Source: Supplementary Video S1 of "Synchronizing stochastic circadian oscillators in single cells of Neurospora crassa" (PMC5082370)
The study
The authors enclose N. crassa conidia (asexual spores) in water-in-oil droplets made with a microfluidic device, record the fluorescence of individual cells for up to ten days, and ask how the clock behaves in single cells and in cells sharing a droplet.

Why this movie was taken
It documents the recording method. Droplets holding different numbers of cells lie in a single layer in a sealed capillary tube 50 µm deep, kept in the dark except during imaging. The cells carry mCherry driven by the promoter of the clock-controlled gene ccg-2, shown in greyscale (brighter means more signal). Mean cell diameter is about 8 µm. The strain is not stated for this movie; it is probably the reference strain MFNC9. Single panel, wide-field fluorescence, 300 ms exposure, one image every 30 min; the printed clock runs from 0 to 213 h. No scale bar.

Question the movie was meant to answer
What happens to the positions, number and appearance of the cells and droplets during a recording of this length?

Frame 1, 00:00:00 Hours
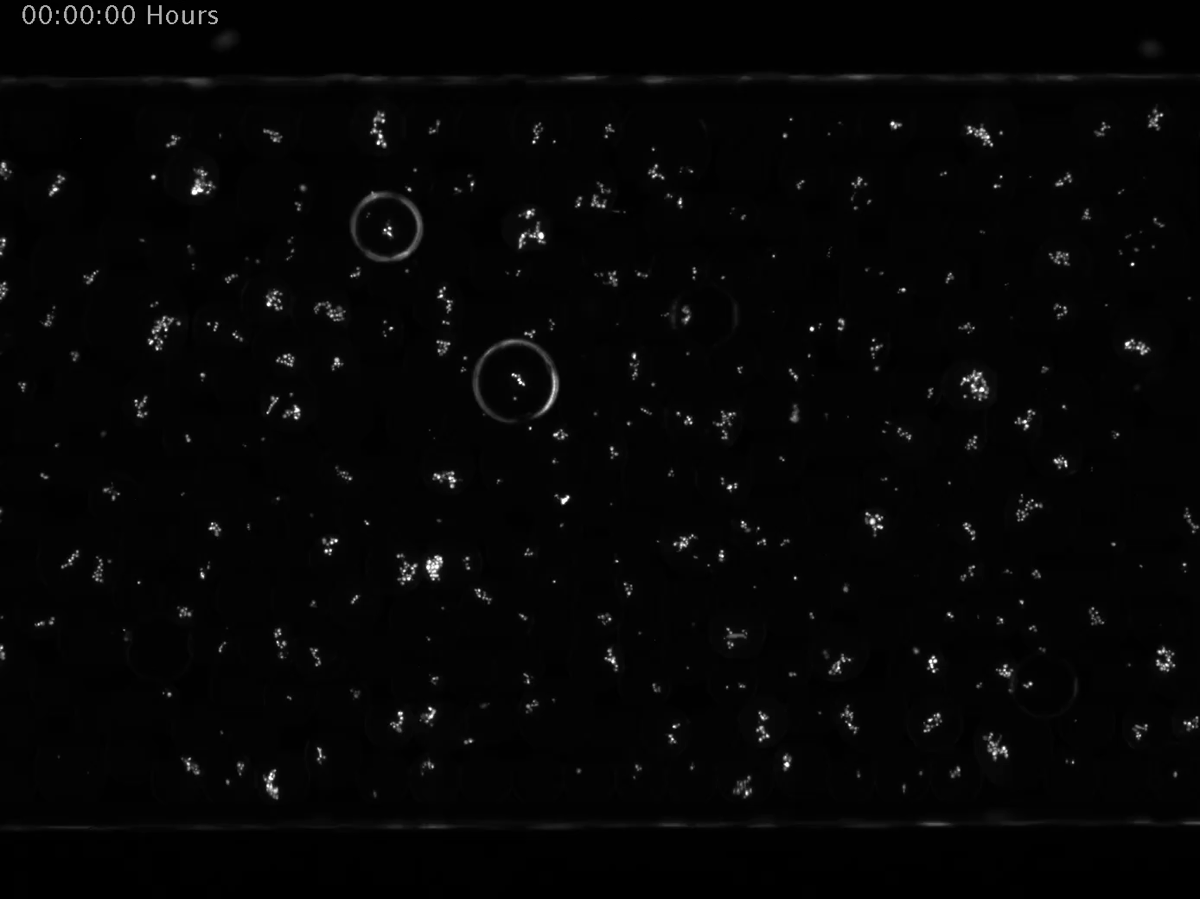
Each bright dot is probably a single Neurospora conidium making mCherry from the ccg-2 promoter, held in an aqueous droplet that oil separates from its neighbours. In Neurospora, the White Collar complex switches on frq, and FRQ protein, with its partners FRH and casein kinase 1, then inhibits that complex until FRQ is phosphorylated and inactivated. This loop takes about 22 h in darkness and drives output genes such as ccg-2, which encodes a hydrophobin of the spore coat. mCherry therefore reports clock output rather than the core loop, and its slow turnover should smooth the rhythm. Droplets with one cell test whether a conidium keeps time alone; droplets with many test whether cells sharing medium influence each other's phase.

At the start the conidia are compact and round, with no hyphae visible, so germination has not evidently begun. They range from lone cells to groups of twenty or more, which lie touching in clumps or short chains, perhaps because they settled together or adhere by their hydrophobic coats. Brightness differs between cells, which could reflect expression, clock phase, size or focus; one time point cannot separate these. Most droplet boundaries are barely visible; the few bright rims probably come from the oil-water interface, not from cells.

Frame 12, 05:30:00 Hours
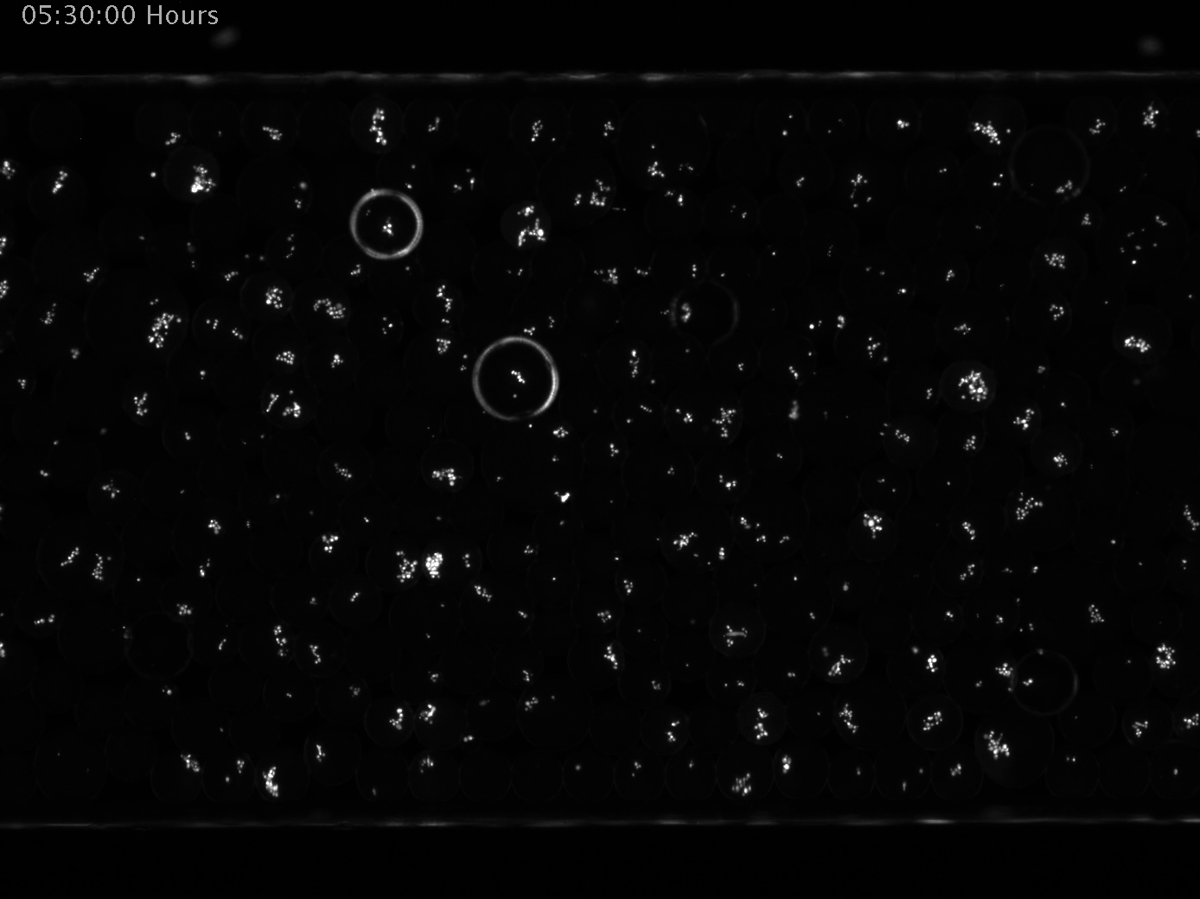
The conidia stay as separate, compact cells with no germ tube. On rich synthetic medium, most active Neurospora conidia reach polar growth by about 2 h and many show a first hyphal branch by about 6 h (PMC6437048). None does so here, so the droplet medium probably restrains growth, which would keep each cell trackable.

Droplets in the right half of the field shift together between 1 and 1.5 h, carrying their non-motile cells by up to about two cell diameters. One droplet near the upper wall then stands out as larger than its neighbours, with a clump and a lone cell at its edge, so two droplets probably merged; the earlier outlines are too faint to prove it. Its rim brightens from about 3 h and is clear by 5.5 h. Protein from a damaged cell could be collecting at the new oil-water interface, but no cell is seen bursting there.

Cells brighten by about 13%, but so does the capillary wall, which holds no cells. The change therefore comes from the illumination, not from ccg-2 output.

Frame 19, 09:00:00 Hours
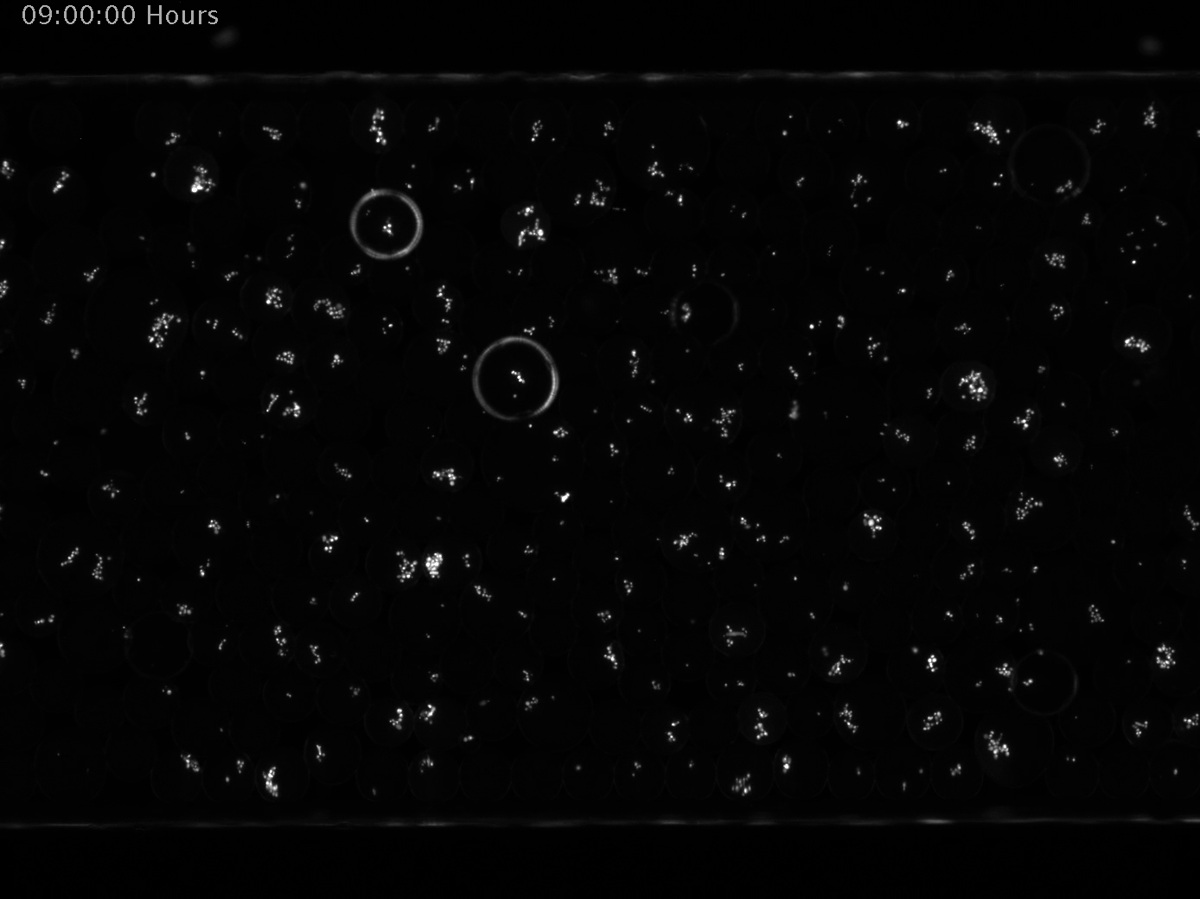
The conidia remain quiescent in form: by 9 h, well past the usual germination window in rich medium, none shows a germ tube or hypha, and no new cells appear beside the existing ones. This strengthens the view that the medium restrains growth, probably through limited carbon. Such cells can still transcribe and translate, which is all the clock needs, so halted growth does not mean a halted oscillator.

Lone cells and clumps hold their places and internal arrangement, so the packed droplets have settled since the early shift. The rimmed droplet near the upper wall keeps its size and its clump. One or two single conidia, however, lose much of their mCherry around 7.5 to 8 h while their neighbours do not. Leakage or death of those cells is one explanation, and a small change of focus another.

Most cells look dimmer, by about 13% since 5.5 h, and the cell-free capillary wall dims by the same amount. The illumination has fallen, so this is not a fall in ccg-2 promoter output.

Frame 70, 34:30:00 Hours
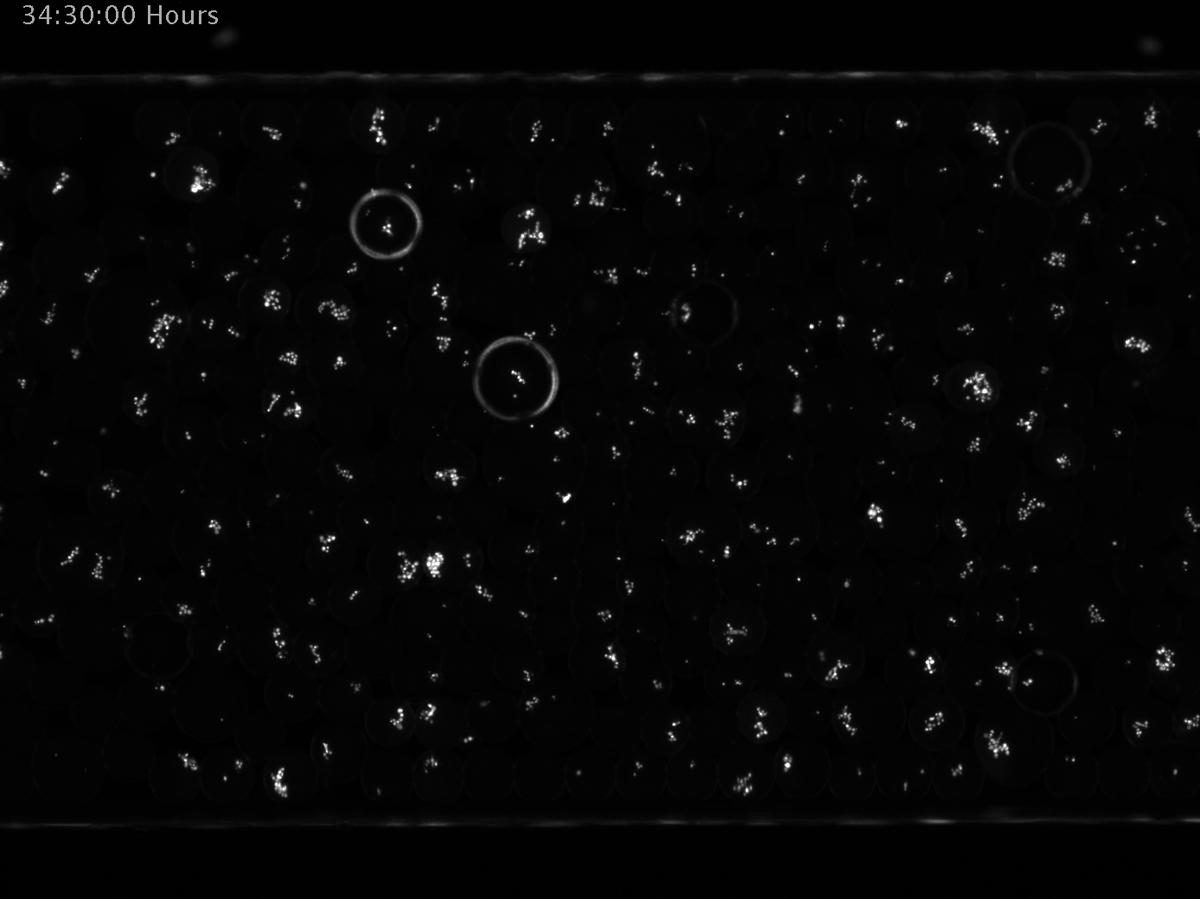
Neighbouring droplets merge and the layer repacks around them, while the conidia stay compact and without germ tubes after about one and a half nominal clock cycles. Between 30 and 30.5 h, right of centre, a small hazy droplet holding a loose clump joins a neighbour with a lone cell. The clump tightens as interfaces and flow rearrange, and the haze around it thins as expected when its medium is diluted. In the same half hour, nearer the lower left, a droplet with one visible cell joins an apparently empty one; at 32 h a third pair joins left of centre. Droplets across the middle and lower field shift with these mergers. Merging matters here because cells that were alone can come to share medium.

A few single conidia inside clumps also dim abruptly near 27 h, so reporter is not kept equally by all cells.

Most cells dim to 17.5 h and brighten by about 22% to 34.5 h, but the cell-free capillary wall follows almost exactly. This swing is illumination and carries no sign of a shared circadian rhythm.

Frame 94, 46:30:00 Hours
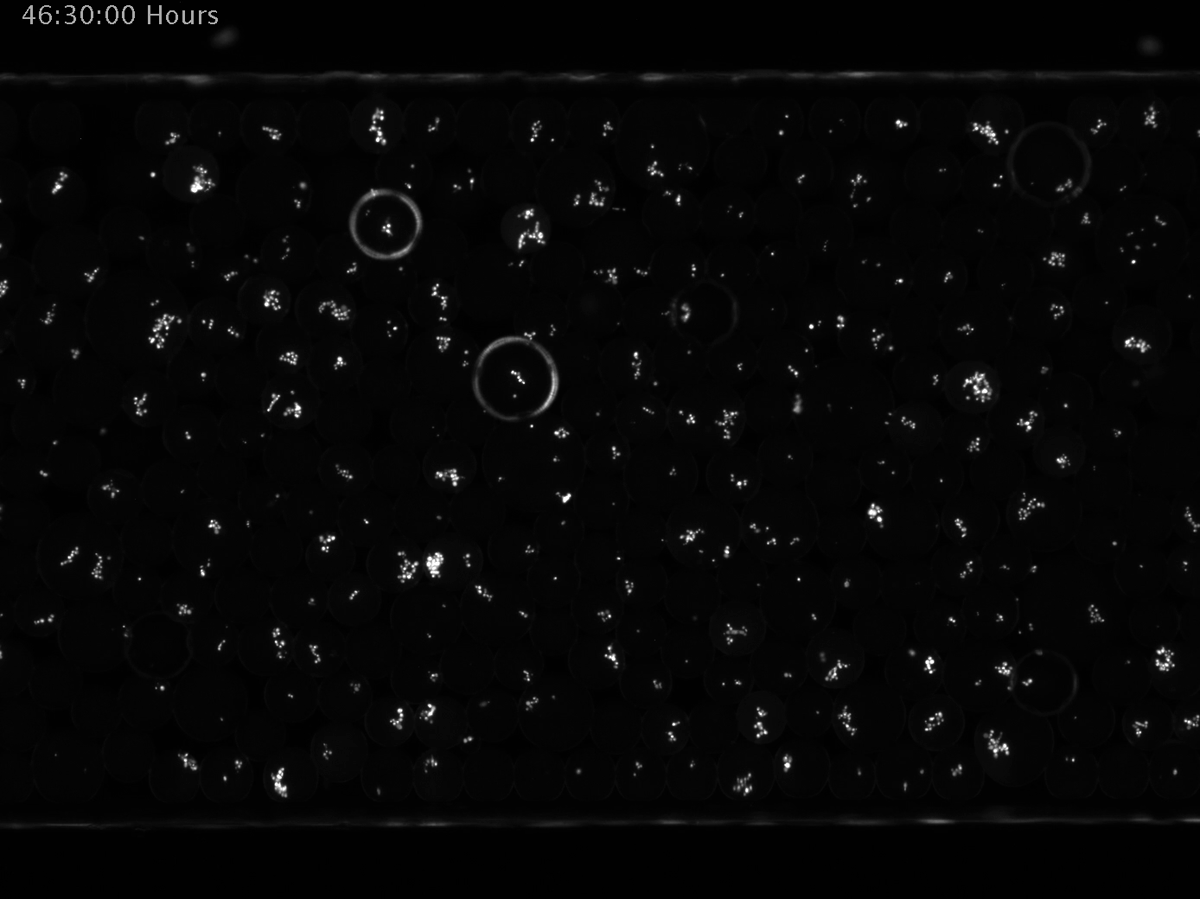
Individual conidia lose their mCherry abruptly during this interval, while the others remain compact, without germ tubes, and in place. Near the lower wall, left of centre, part of a small clump dims between 37.5 and 38 h and its droplet gains a faint even haze at the same moment. The haze is still there at 46.5 h. Such timing fits a cell whose membrane failed and released soluble mCherry into the medium, where the oil interface holds it. A focus change would not fill the whole droplet. A lone conidium right of centre also loses most of its signal near 37 h, and one of a pair dims near 44 to 45 h, though without an obvious haze. The long recording therefore includes occasional cell damage or death.

The droplet shifts seen before 34.5 h have stopped, so the layer has repacked into a stable state.

Most cells dim slightly to 38 to 40 h and then brighten by about 22% to 46.5 h, with the cell-free wall doing the same. Illumination explains this, so the spacing from the earlier dip is not evidence of a clock.

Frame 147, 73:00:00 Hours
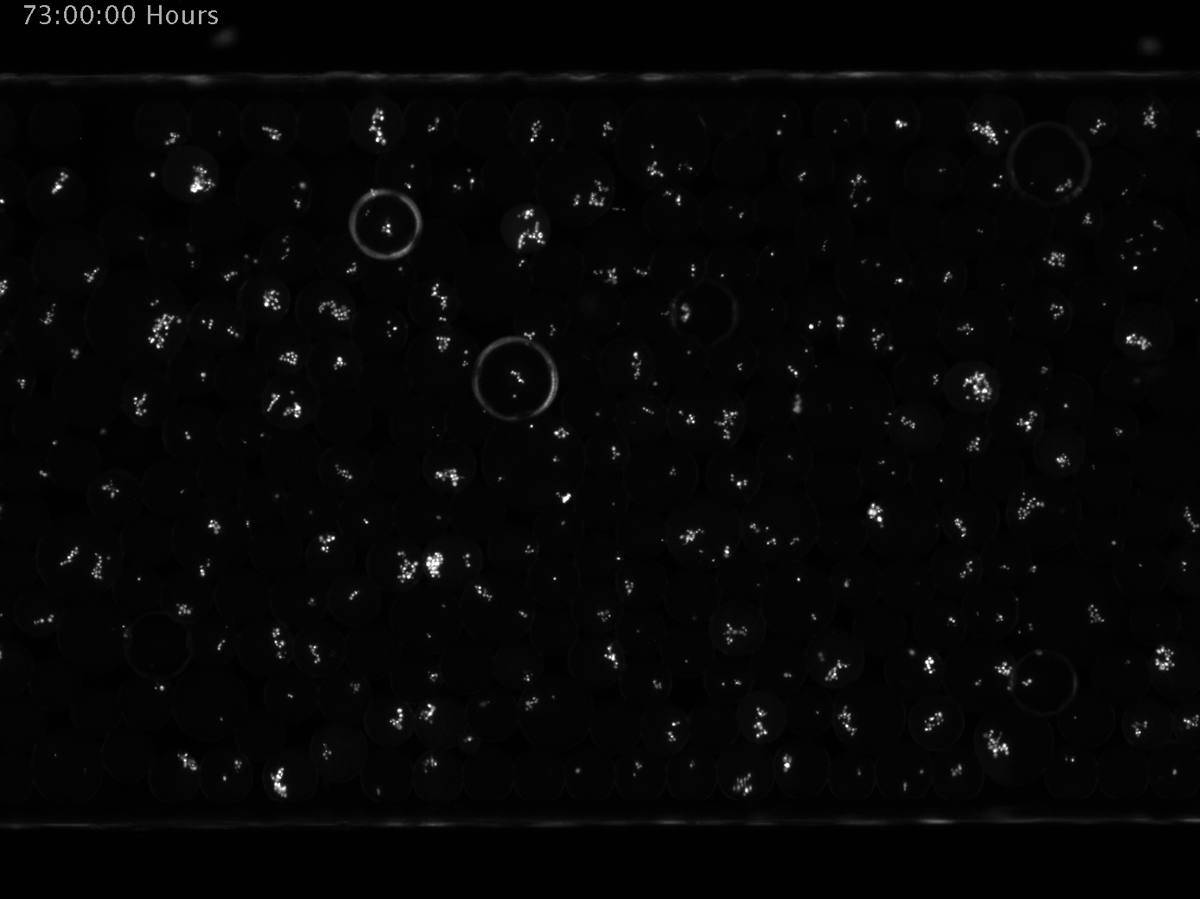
A few more conidia spill their mCherry, while most stay compact, without germ tubes, and in their droplets through a third day. Between 54 and 54.5 h part of a clump in the lower middle field dims abruptly and its droplet becomes slightly hazy. Between 62 and 62.5 h one of a touching pair near the lower wall dims and its very small droplet fills with clear haze, because the released protein is diluted little there. These match the loss at 38 h and support membrane failure of single cells. The older hazy droplet near the lower wall keeps its haze, as expected for protein trapped by oil.

The two brightest droplet rims fade more than the cells. If they hold fluorescent material with no resupply, bleaching or slow loss would do this, but their composition is unknown.

All cells brighten to a plateau near 55 to 65 h and then dim, as does the cell-free capillary wall, so illumination sets this. No shared rhythm is left once that is allowed for. Isolated conidia in such droplets have been reported to keep rhythms of about 21 h at different phases, with none in their average (PMC12848316), so this is no argument against single-cell clocks.

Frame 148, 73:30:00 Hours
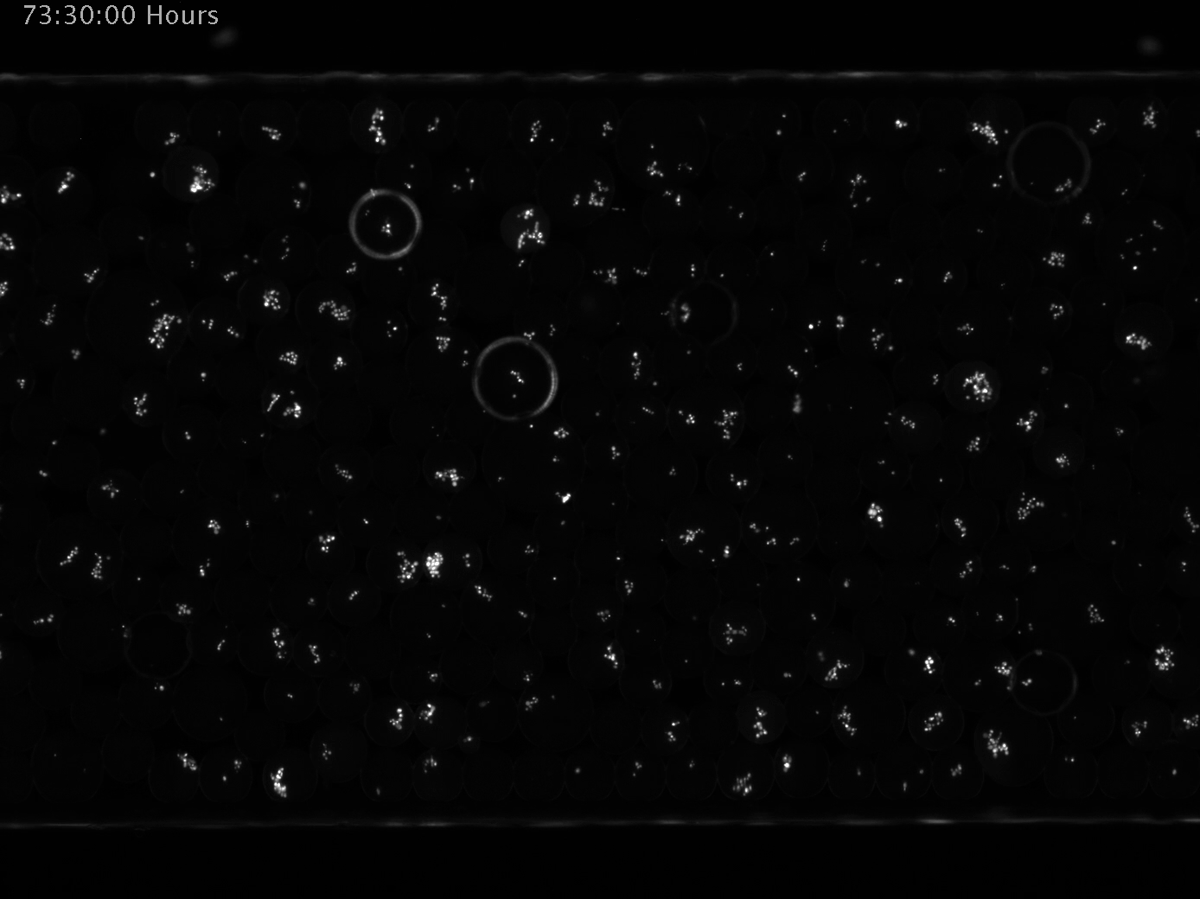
The conidia remain arrested, but a few droplets at the left edge of the field, just below the upper wall, shift within one 30 min interval and carry their cells with them. Two clumps come into view there: one had shown only a single cell at the edge, the other was out of sight. A neighbouring clump moves slightly inward with its arrangement kept. This looks like transport rather than proliferation, because whole groups arrive at once beside a displaced neighbour, and budding or germination would not make several full-sized conidia this fast.

Nearly all other cells hold their positions, so the repacking is local, and the stable state I described at 46.5 h can still give way. A droplet merging or oil moving outside the field could have released the push, but neither is visible. More cells in view therefore does not mean more cells in the capillary. Cells dim together by about 9% in this single step and the cell-free capillary wall by about 10%, so the illumination dropped; ccg-2 output could not change in every cell this fast.

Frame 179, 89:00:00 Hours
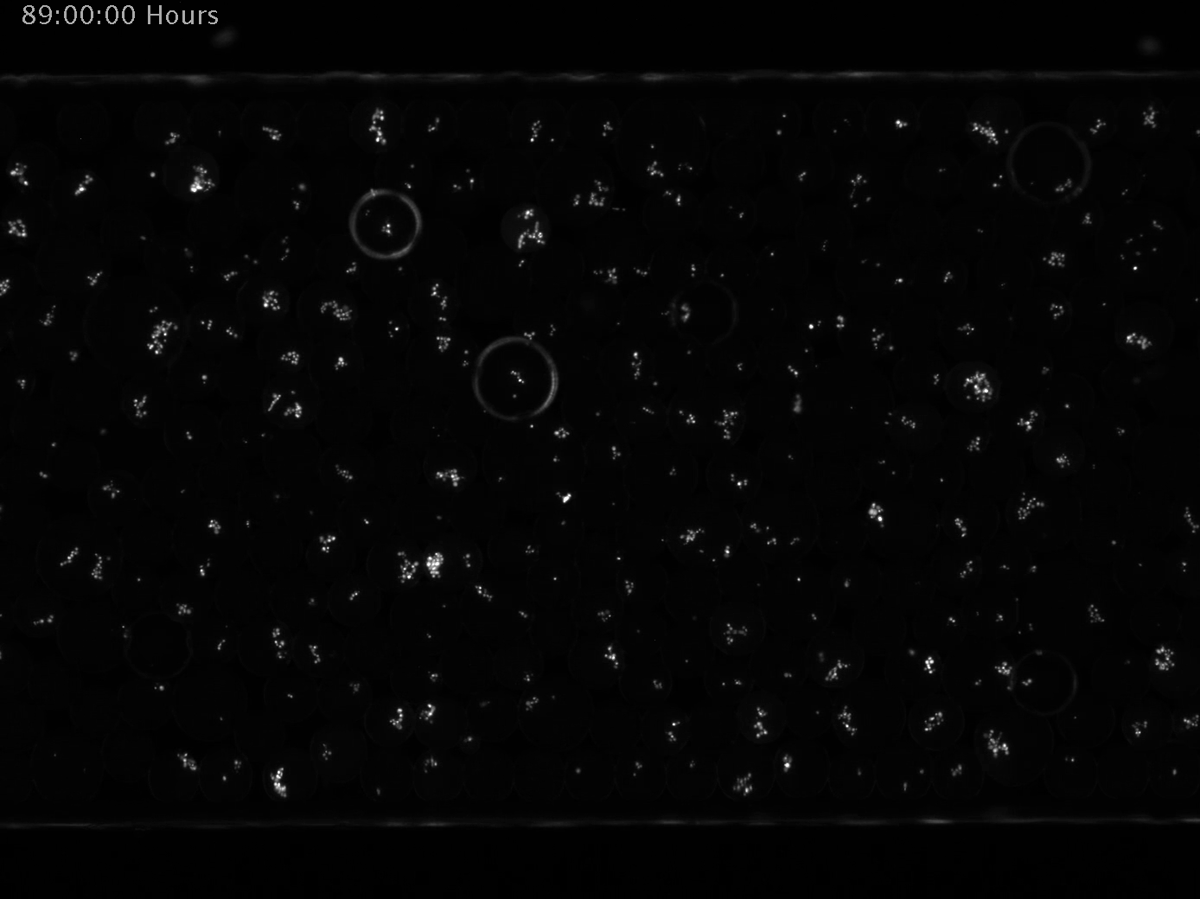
The conidia stay arrested through 89 h, more than four nominal clock cycles, still compact and without germ tubes, while droplets at the left edge below the upper wall keep carrying cells into new positions. The two newly arrived clumps move farther inward and toward that wall, fully into view and mostly by 84 h, and their neighbour shifts inward too, mainly by 76 h. The jump seen at 73.5 h was therefore the start of a slower local repacking. Because these clumps travel largely intact, their droplets are probably finding space in the packed layer. A large clump farther inside also shifts slightly, perhaps settling within its droplet. Nearly all other cells stay trackable.

Most cells brighten by about a fifth from 75 to 81 h and dim by as much by 89 h. The cell-free capillary wall rises and falls by the same amounts, so this is illumination. Bleaching could not recover, and ccg-2 output could not dim the wall.

